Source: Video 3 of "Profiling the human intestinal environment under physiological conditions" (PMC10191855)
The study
The authors developed a swallowable capsule that collects fluid from inside the human intestines during normal digestion, and compared the microorganisms, viruses, host proteins and bile acids in these samples with those in stool.

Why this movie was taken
It is the stool comparison for a viability test of bacteria collected by the capsules. Fresh human stool was resuspended under anaerobic conditions; for the capsule sample, cells were placed on a nutrient pad sealed against oxygen, and the stool movie appears to use the same set-up. The imaging method is 1% agarose with BHI medium, sealed, at 37 °C. The image is phase contrast in a single panel, with no stain or fluorescent marker; the bacteria are an undefined natural mixture. The printed clock runs from 00:00:00 to 03:58:00 (read as h:min:s), about 2 min per frame over 120 frames. Scale bar 10 µm. The large bright bodies are not identified for this movie. File order and caption both point to Video 3, but a similar movie of a capsule sample exists and no label in the frames names the sample.

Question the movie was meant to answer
What do individual bacteria from fresh stool do over about 4 h on a nutrient pad, and does this differ from cell to cell?

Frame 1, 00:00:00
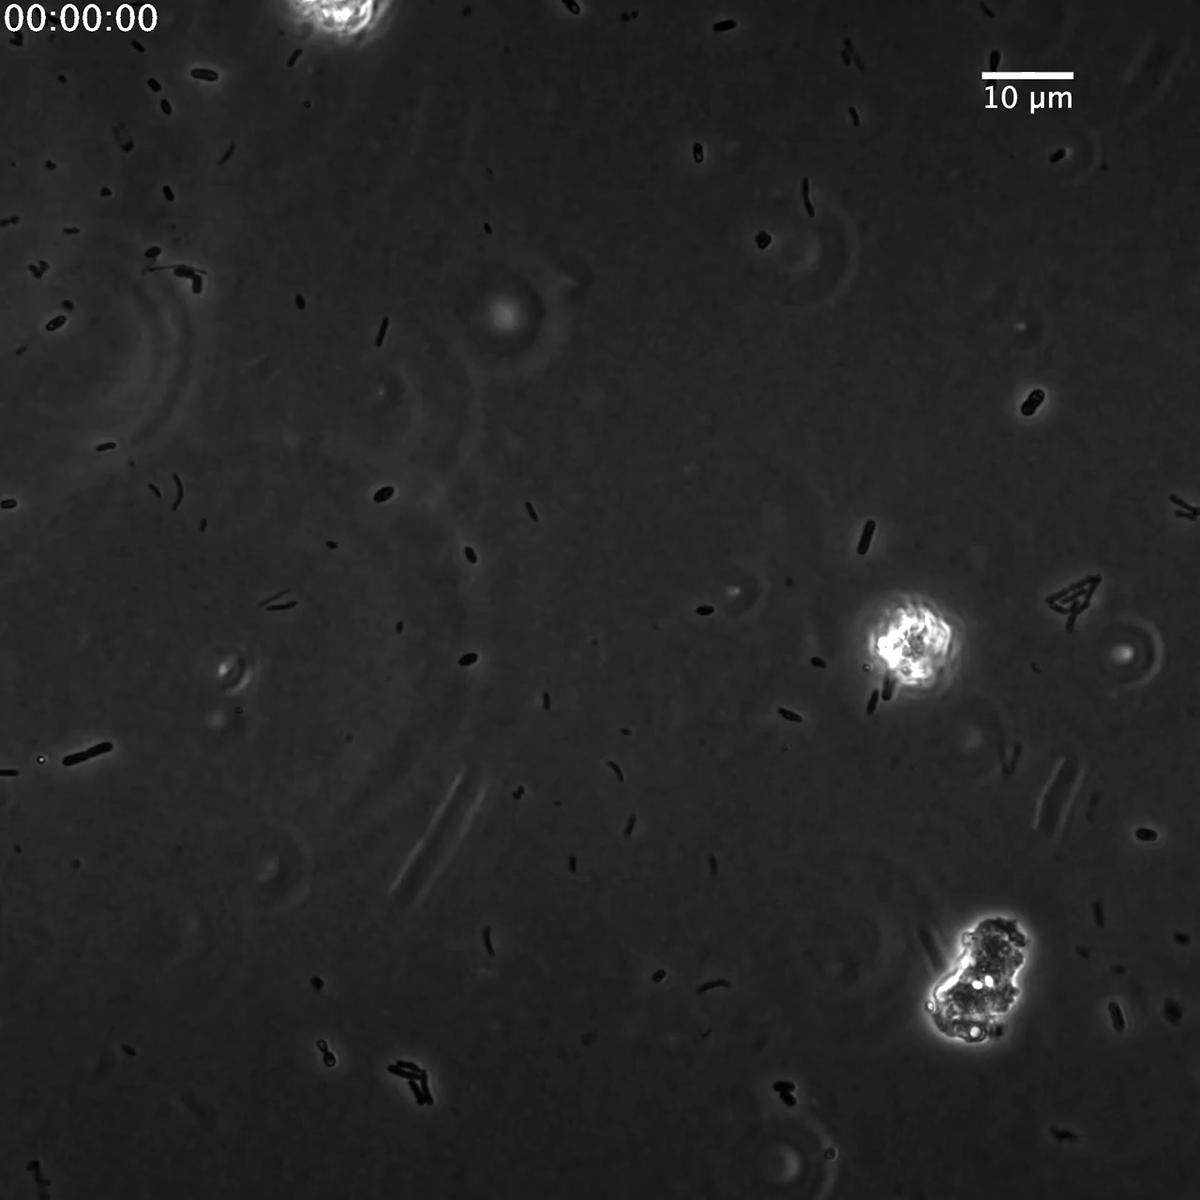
Stool carries a dense community of gut bacteria, many of them strict anaerobes that reach the distal colon after nutrients have been depleted, so living cells sit beside dormant, damaged and dead ones. Here that mixture is spread on a BHI nutrient pad at body temperature and sealed from oxygen. A cell that can restart metabolism should elongate, divide and leave its daughters beside it as a microcolony. Others may wait through a long lag, stay inert or lyse, and the experiment asks which cells do which.

At time zero the community is sparse and mixed: short ovals, straight rods, curved cells and a few small groups, mostly about 1–4 µm long, which points to several taxa, though shape alone cannot name them. Most are phase-dark, so they still hold dense cell contents, but a recently dead cell can look the same; only growth will show viability. A few two-lobed cells and end-to-end pairs were probably dividing, or had just divided, before plating. The angular cluster of rods near the bright round body may be sisters that stayed attached. That body and the irregular one below it, with its refractile granules, far exceed bacterial size and could be food residue, host material or aggregates. No microcolonies have formed yet.

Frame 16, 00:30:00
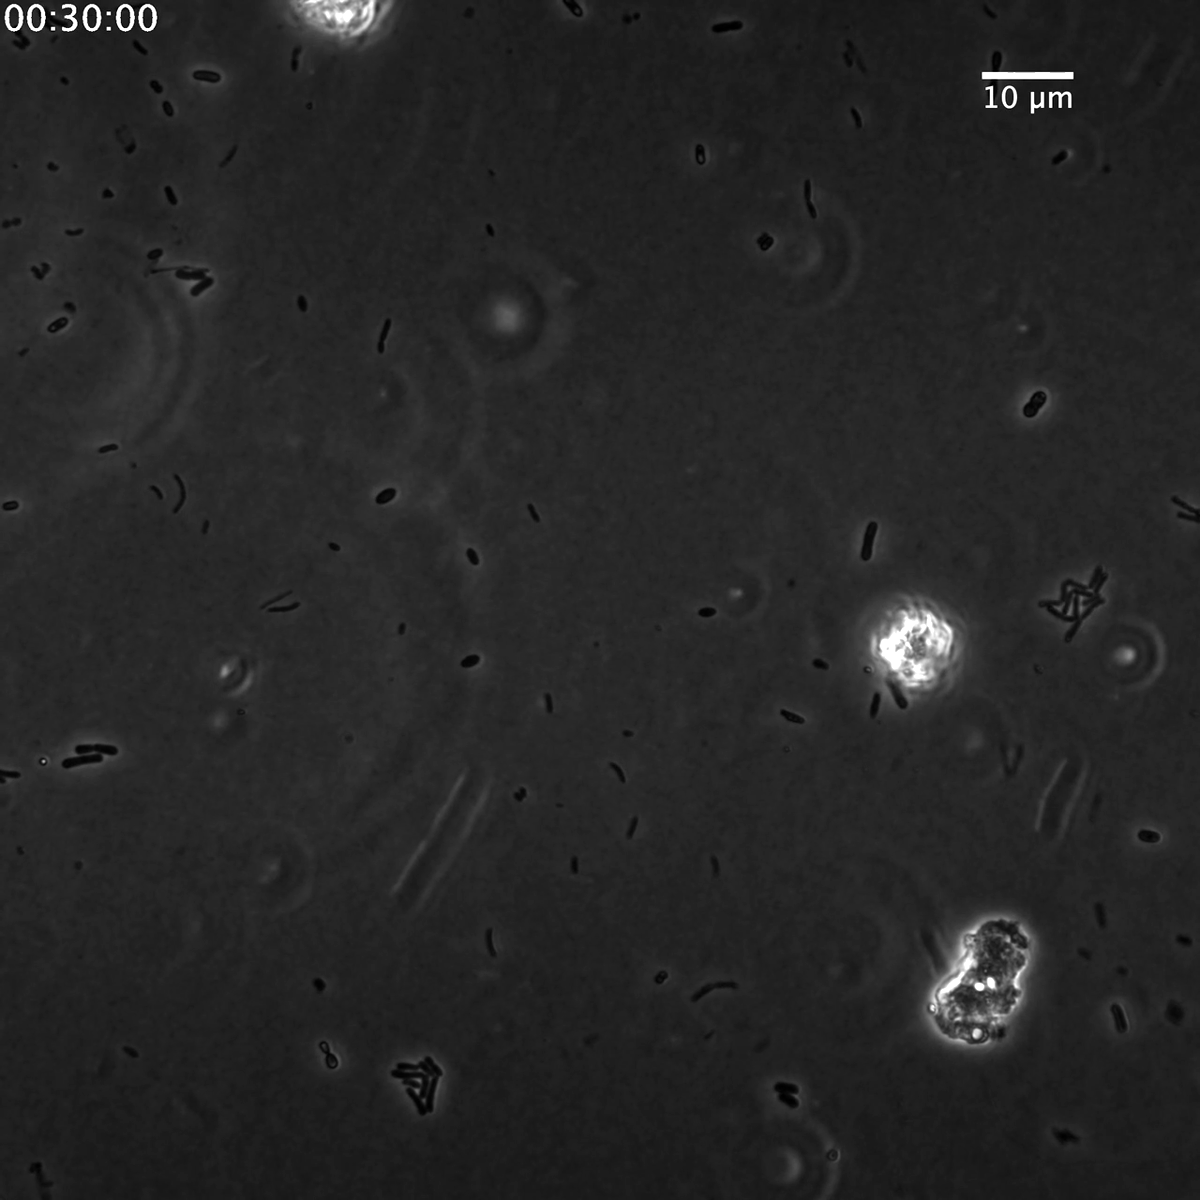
A small minority of the stool bacteria has resumed growth within half an hour, so these cells probably arrived with working ribosomes and energy metabolism and needed little or no lag. The angular cluster beside the bright round body is adding rod length and pushing new arms outward, and the rod group in the lower left has packed into a larger fan. Both are becoming microcolonies, which supports the earlier guess that these were attached sisters. Their sharp angles probably arise because elongating rods stay joined at their poles, or stick to the pad, and buckle as they push on each other.

The end-to-end pair near the left edge slipped to lie side by side between about 10 and 16 min, as expected when separated daughters elongate past each other. A curved cell left of the irregular body has also lengthened and now looks jointed, perhaps nearing division.

Most single ovals and short rods, and the large two-lobed cell, show no clear growth. They may be in lag, slow-growing, unsuited to BHI, or dead.

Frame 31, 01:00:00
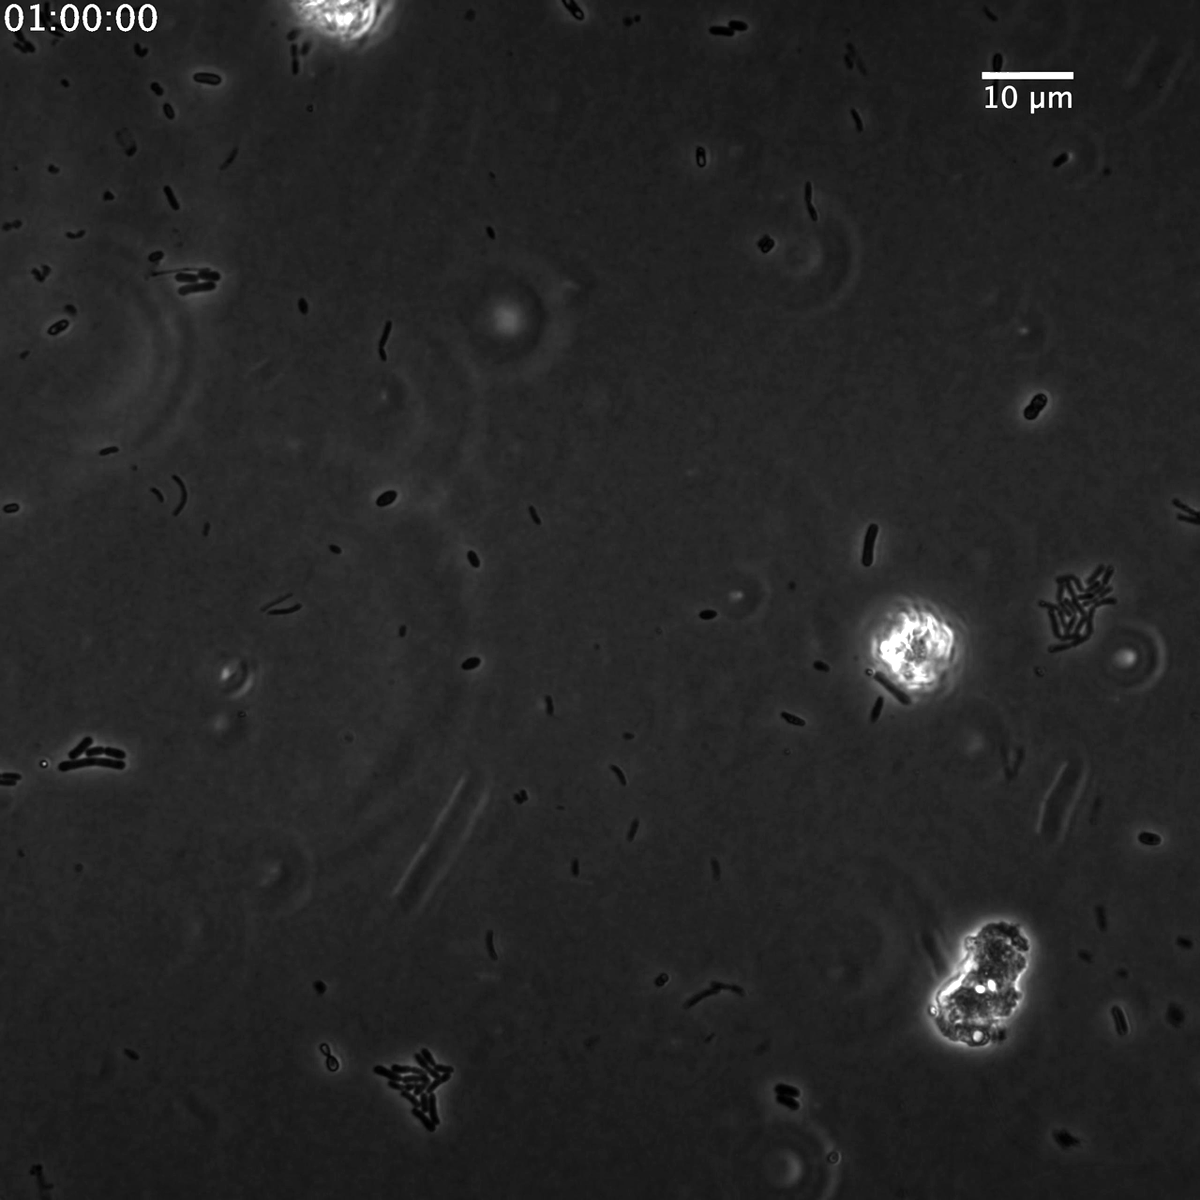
The fast-starting minority is now in sustained growth, with biomass rising through repeated elongation and division. The angular colony beside the bright round body fills its open gaps with new rods and expands about 1.7-fold in 30 min, a doubling time near 40 min. That pace fits rapid growers on rich medium, but does not identify them. The lower-left fan expands equally fast and opens into splayed arms, probably because elongating rods push against neighbours still held at their poles or stuck to the pad.

Smaller families follow. The left-edge pair adds a short rod angled off its upper side, and the upper-left rods align into a larger bundle, doubling in about an hour. The jointed curved cell left of the irregular body lengthens and kinks into angled segments, supporting impending or completed division, though the septum cannot be resolved.

A slower class is also awake but still single. The rod just above the upper-left bundle has gained about two-thirds in area since the start, and the thick rod just above the round body has stretched from 4.3 to 5.2 µm without dividing. A rod below the round body swings alongside it; growth is uncertain because the halo hides one end.

Most isolated ovals and short rods remain unchanged, so the same medium and warmth have not roused them after an hour.

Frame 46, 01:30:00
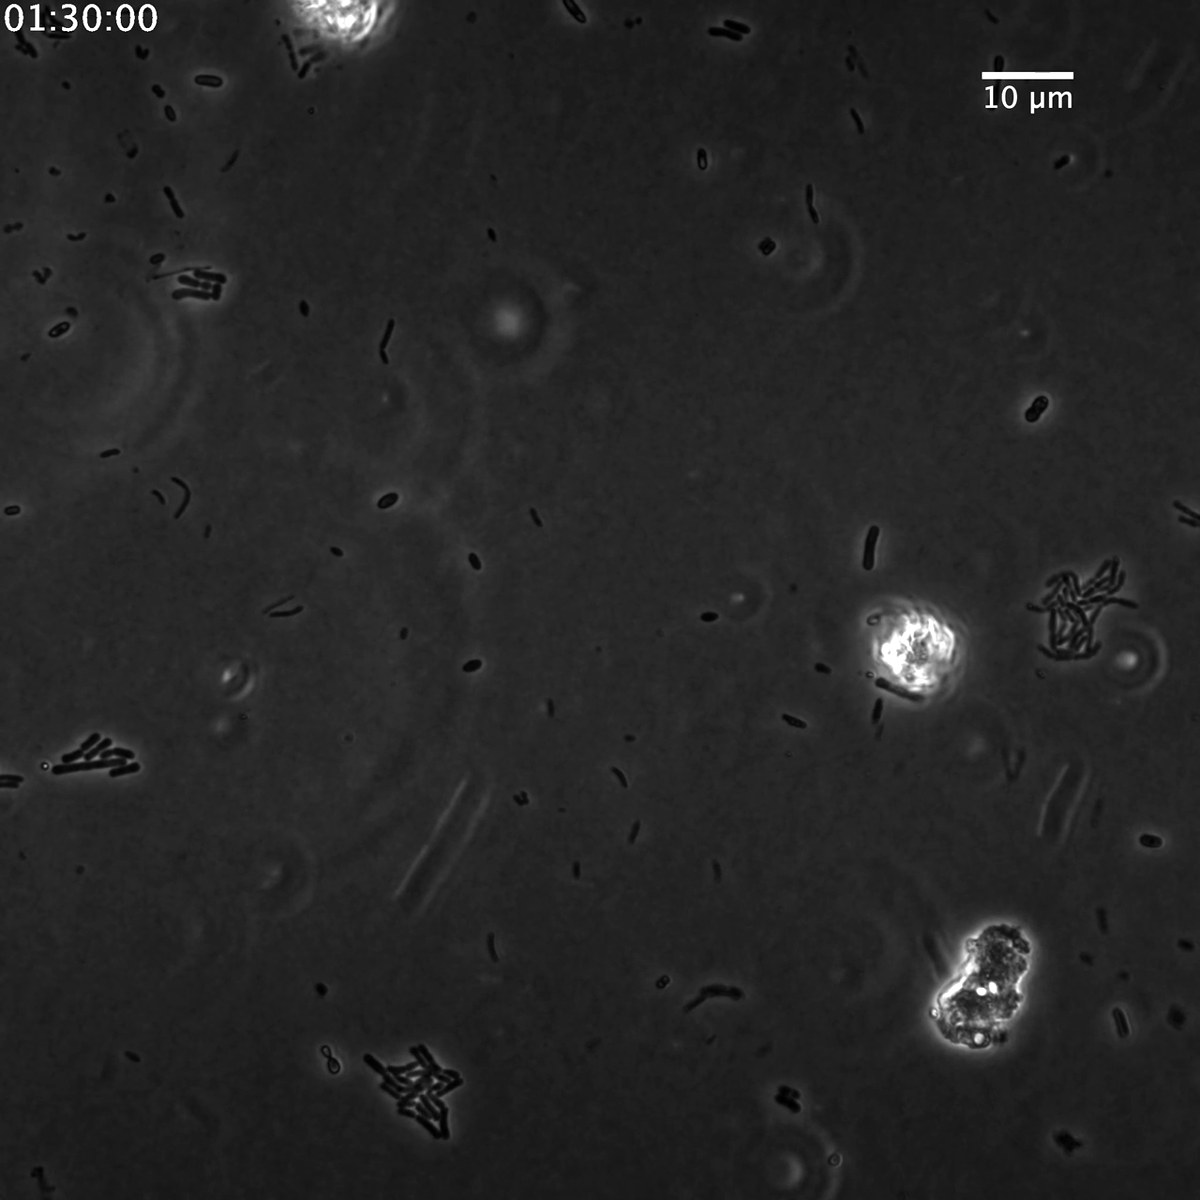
The growth gap is widening: the same few families keep converting BHI nutrients into new cells, while most neighbours stay inactive and one cell fails. The angular colony beside the bright round body extends rods from several sides and packs its lower part more tightly. The lower-left fan thickens into a compact block of stouter rods, so different cell types probably share this rapid restart.

The left-edge family now carries a row of slanted, parallel rods above one long rod. Daughters probably swing aside after division while staying in contact near their poles. The upper-left bundle also gains stacked rods. Left of the irregular body, the jointed family thickens along its right arm, probably because new cells are folding alongside one another.

Below and left of the irregular body lies a pair of stout cells. The upper one turns patchy at about 01:16 and then pales and shrinks, while its partner stays dark. Leakage of cytoplasm through a failing envelope would do this, so a cell can still be lost on the pad after plating.

Below the round body, a thin, pale cell comes to rest at the tip of the short rod. Its faintness and shifting angle suggest a loosely attached neighbour rather than a daughter.

The large two-lobed cell and most isolated ovals still do not grow. If the two-lobed cell was dividing before plating, it has stalled; being dark does not prove it is alive.

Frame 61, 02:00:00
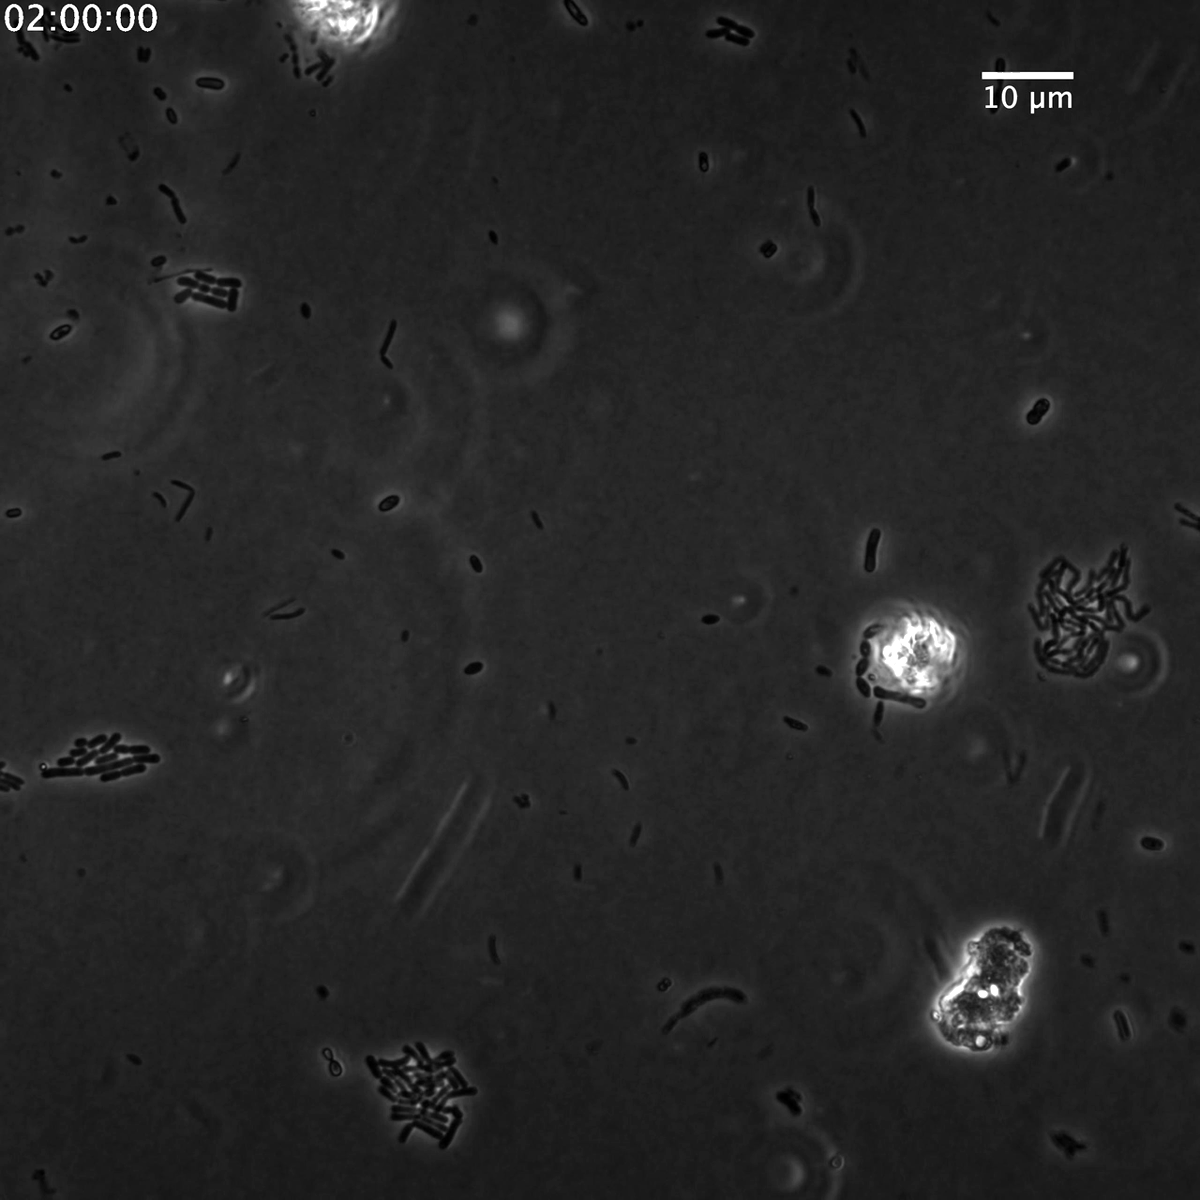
A newly visible lineage joins the growers after about 90 min, so the cells differ in when they start growing as well as whether they do. At the left margin of the round body, a small cell darkens and pushes outward by about 01:40. It becomes a short chain of ovals by 01:44, then swings down along the body's surface as more ovals appear. Repeated division without full separation would give this chain. It lengthens so fast, though, that some cells probably slid out from under the body or its halo; a germinating spore is possible but unproven.

The established families keep growing. Rods fill gaps in both large colonies, and the left-edge family's slanted rods fold into a flatter, longer raft. The jointed family left of the irregular body extends and straightens into a smooth arc, as a growing chain or filament would. The single rod just above the upper-left bundle has now bent in the middle, as a rod dividing into two would, and is nearly three times its starting size, so this slower cell is a true grower as well.

Below the round body, the short rod keeps its length while the thin, pale cell at its tip swivels, as a loosely tethered neighbour would. The two-lobed cell and most single ovals remain inactive.

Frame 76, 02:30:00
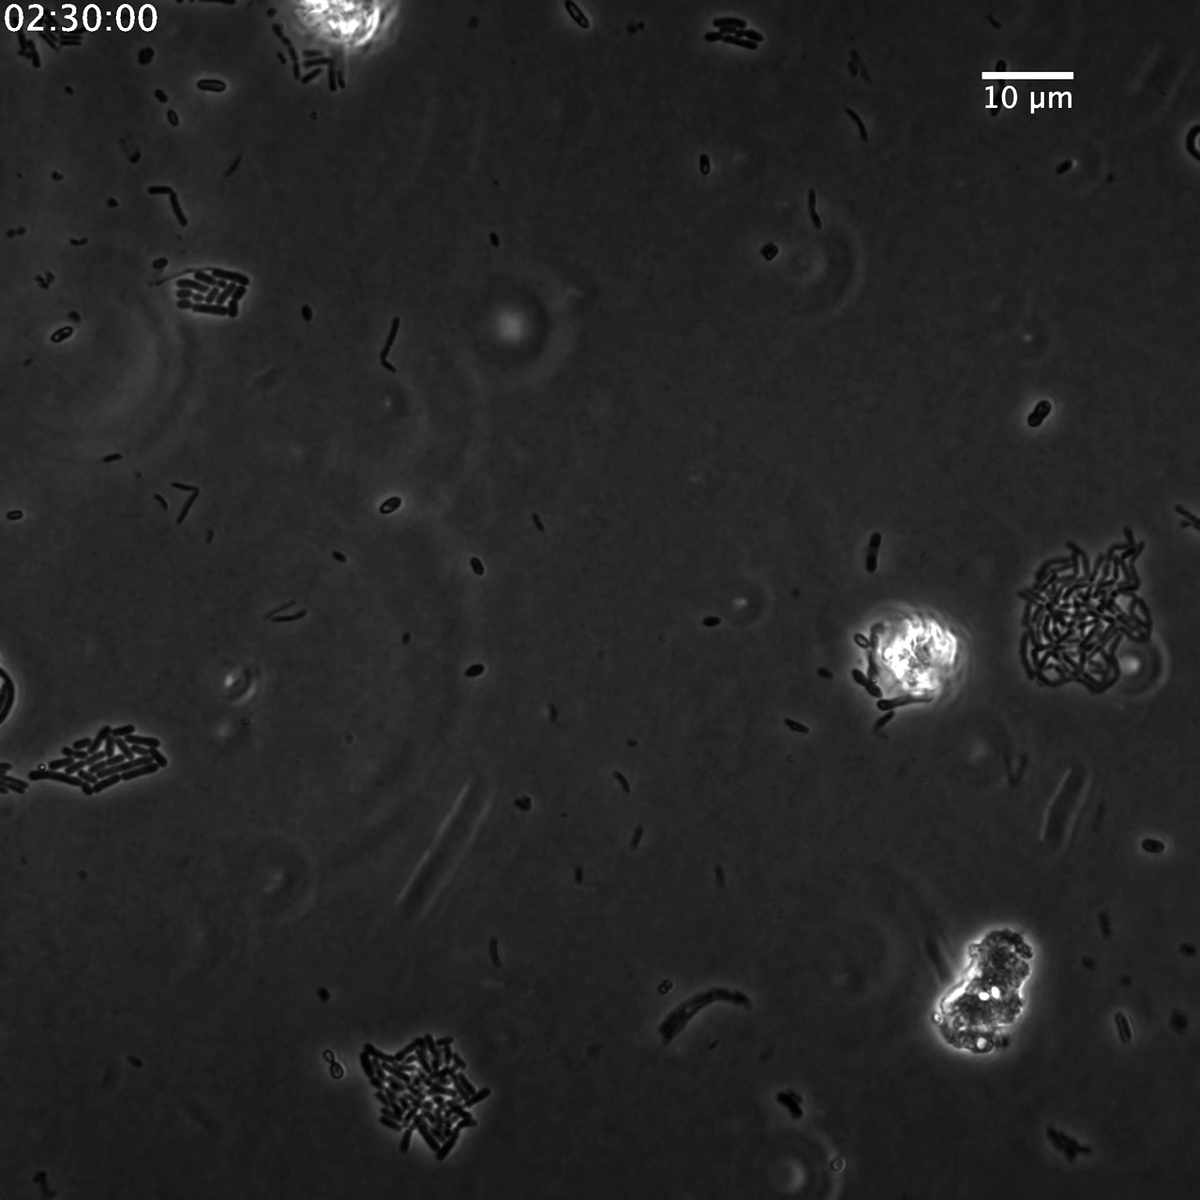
The established microcolonies are still growing by elongation and division, doubling about every 50 min, but one cell that had restarted now fails. The thick rod just above the round body had lengthened by a quarter without dividing. At 02:08 its bright outer rim vanishes within one 2-min step, its contents draw apart into two dark blocks with a pale middle, and it shortens from about 5.3 to 4.8 µm by 02:30. The two-lobed cell nearby keeps its rim, so a focus change is unlikely. Sudden loss of turgor and leakage of cytoplasm fits best. In *E. coli*, wall failure can likewise strip out protein yet leave the cell's shape (PMC3869158).

The angular colony spreads toward the round body and downward, while new rods fill its interior gaps. The lower-left fan, left-edge raft and upper-left bundle also pack more tightly. Left of the irregular body, the curved family thickens at its lower end, probably as daughters slide side by side; this favours a chain of cells over one long filament.

The late lineage on the round body splays and regroups without a clear gain in number, so sliding out from under the body now looks likelier than very fast division. By 02:18 one upper oval has a pale centre, which could mean lost contents or simply tilt.

Curved dark strands about one rod wide newly appear at both side edges by 02:30 and are probably bending, thread-like bacteria. Most isolated ovals remain inactive.

